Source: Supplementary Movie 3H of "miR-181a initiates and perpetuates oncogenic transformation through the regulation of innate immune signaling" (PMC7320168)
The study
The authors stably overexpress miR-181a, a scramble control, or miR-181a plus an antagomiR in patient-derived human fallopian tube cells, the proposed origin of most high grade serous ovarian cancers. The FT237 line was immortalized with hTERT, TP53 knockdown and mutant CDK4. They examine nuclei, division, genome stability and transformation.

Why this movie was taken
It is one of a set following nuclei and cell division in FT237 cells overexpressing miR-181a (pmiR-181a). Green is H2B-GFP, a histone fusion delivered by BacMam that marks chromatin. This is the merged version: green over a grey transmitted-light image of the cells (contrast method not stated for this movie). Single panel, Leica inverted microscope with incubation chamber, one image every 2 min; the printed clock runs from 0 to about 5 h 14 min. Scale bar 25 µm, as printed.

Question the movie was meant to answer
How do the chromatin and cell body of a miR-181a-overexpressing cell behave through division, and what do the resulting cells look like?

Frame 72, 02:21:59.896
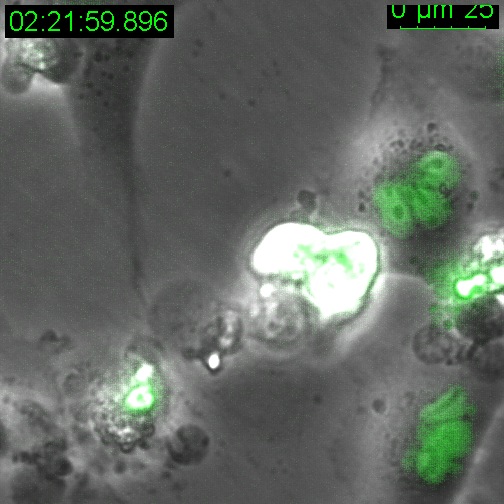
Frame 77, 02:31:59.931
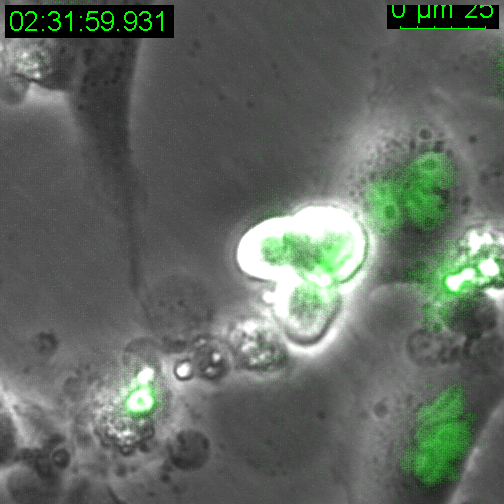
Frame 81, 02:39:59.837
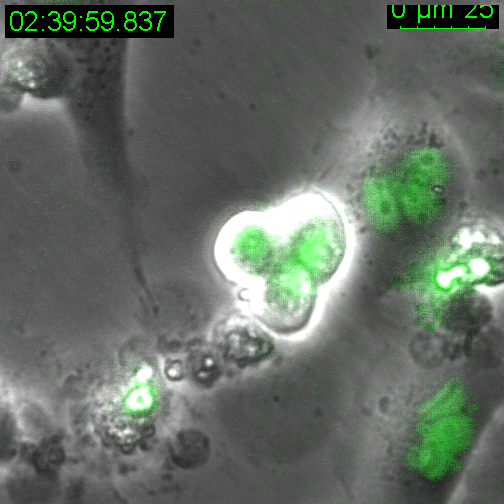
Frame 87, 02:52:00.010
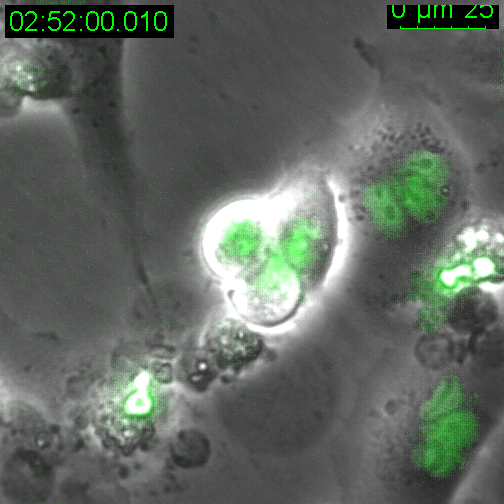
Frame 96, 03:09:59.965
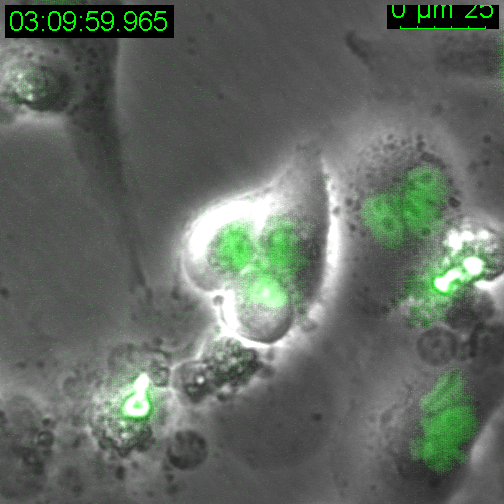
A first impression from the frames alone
One mitosis gives three nucleated daughters that all survive, respread and stay apart. Seen: the round cell becomes three-lobed by 2:22, each lobe holds an H2B-GFP mass by 2:52, and three spread cells with borders or gaps between them remain at 5:14 with no refusion. The earlier notes measured roughly a third of the signal in each. Known: many multipolar divisions end in furrow failure, refusion or daughter death. Inference: a tripolar spindle followed by near-complete three-way cytokinesis. Equal bulk chromatin can hide unequal chromosome content, and p53 knockdown may permit short-term survival.

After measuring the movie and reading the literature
One cell divides three ways, as already reported
A single fallopian tube cell carrying extra miR-181a splits into three cells that each keep a nucleus and stay alive and apart for about three hours, which is the very event the authors print and count in their Figure 3.

The observation is right for the one cell filmed. A single cell with one two-lobed nucleus rounds up and stays one round body with one chromatin mass for nearly an hour. At about 2:20 its outline becomes three-lobed, and by 2:52 each lobe holds its own H2B-GFP mass. The three bodies flatten and move apart, and three of three remain at 5:14. Movie 3G, the fluorescence channel of the same cell, agrees: signal between the upper nucleus and the others falls to background and the distances grow.

What could not be tested comes next. Nothing marks spindle poles, membranes or chromosome identity, and filming stops about three hours after furrowing. A tripolar spindle is therefore inference. Two measurements pull against the tidy reading. The upper mass leaves first and the other two part later, perhaps because they overlap along the line of sight. The middle and lower cells stay close, and the gap between their nuclei keeps a little signal; a bright edge separates the cells, but a thin link is not excluded.

The nuclei hold about 33, 36 and 31 percent of the final signal across thresholds. Total signal also fell to 59 percent, more than in a dead-cell body nearby, so only relative shares can be used. Similar bulk signal does not show balanced chromosomes; published chromosome counts in multipolar divisions are near random (PMC2289843).

The proposed role of p53 knockdown is untested. Scramble and miR-181a cells share that background, and in one published test p53 changed multipolar frequency more than tetraploid cell death (PMC3208627).

No independent movie repeats the event: six of six other clear divisions, in four movies, were two-way. These were chosen examples and give no frequency.

The finding is not new. The movie is titled multipolar cytokinesis. Figure 3f prints this cell as its example and plots the frequency in all three lines. Figure 3g has the fate 'three abnormal daughters survive', with about four lines per hundred divisions in miR-181a cells and about one each in scramble and antimiR, so it is not exclusive to miR-181a. The text follows abnormal daughters to 72 hours. Viable tripolar division with clonal outgrowth is known elsewhere (PMC13325660). Only the signal share from one cell is added. The result is real and already reported, so I score it low.

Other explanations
(1) Two successive two-way cleavages. For: the upper mass leaves first and the others part late. Against: three cell lobes already at frame 71, and overlap along the line of sight could explain the late split. About 7%. (2) A second cell overlapping the mother. Against: one round outline and one chromatin mass for nearly an hour. About 1%. (3) Other or undetermined, about 2%. Separate from these, and compatible with the main explanation: a thin cytoplasmic or chromatin link still joining middle and lower cells at the end. For: they stay close, with weak signal in the gap. Against: continuous phase edge. About 20%.

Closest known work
Nearest: PMC7320168, the source paper (opened): the same cell, imaged, counted, and with a surviving-three fate class. All that is left as new is the per-daughter signal share from 1 cell. PMC3208627 (opened, passages): live H2B imaging of tripolar mitosis in binucleate cells, more frequent with abnormal p53, with little p53 effect on tetraploid cell death; differs in cell type and drug-induced binucleation. PMC2289843 (opened, passages): H2B-GFP time-lapse and chromosome probes in multipolar mitoses; allotment near random, DNA distribution highly variable; differs in cell lines. PMC13325660 (opened, passages): viable spontaneous tripolar mitosis with clones grown from tripolar cells; differs in cell lines (MCF10A and a cancer line). PMC11441705 (opened, passages): multipolar divisions and fate in OVCAR8 cells under chemotherapy. PMC8649171 (opened, passages): TP53 loss and chromosomal instability in fallopian cells; the passages returned do not describe multipolar division. PMC4891019 and PMC5355243 (not opened, search listing only): multipolar division after cytokinesis failure.

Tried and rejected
Overlapping second cell (rejected). Nuclei rejoining (rejected). Repeated frames (none). Equal share as a threshold artefact (stable over four thresholds). Mother-to-daughter signal conservation (abandoned: bleaching, clipping, focus). First share script crashed and was replaced by a check. Automatic segmentation in a check sometimes cut the middle nucleus in two, so shares rest on a check.

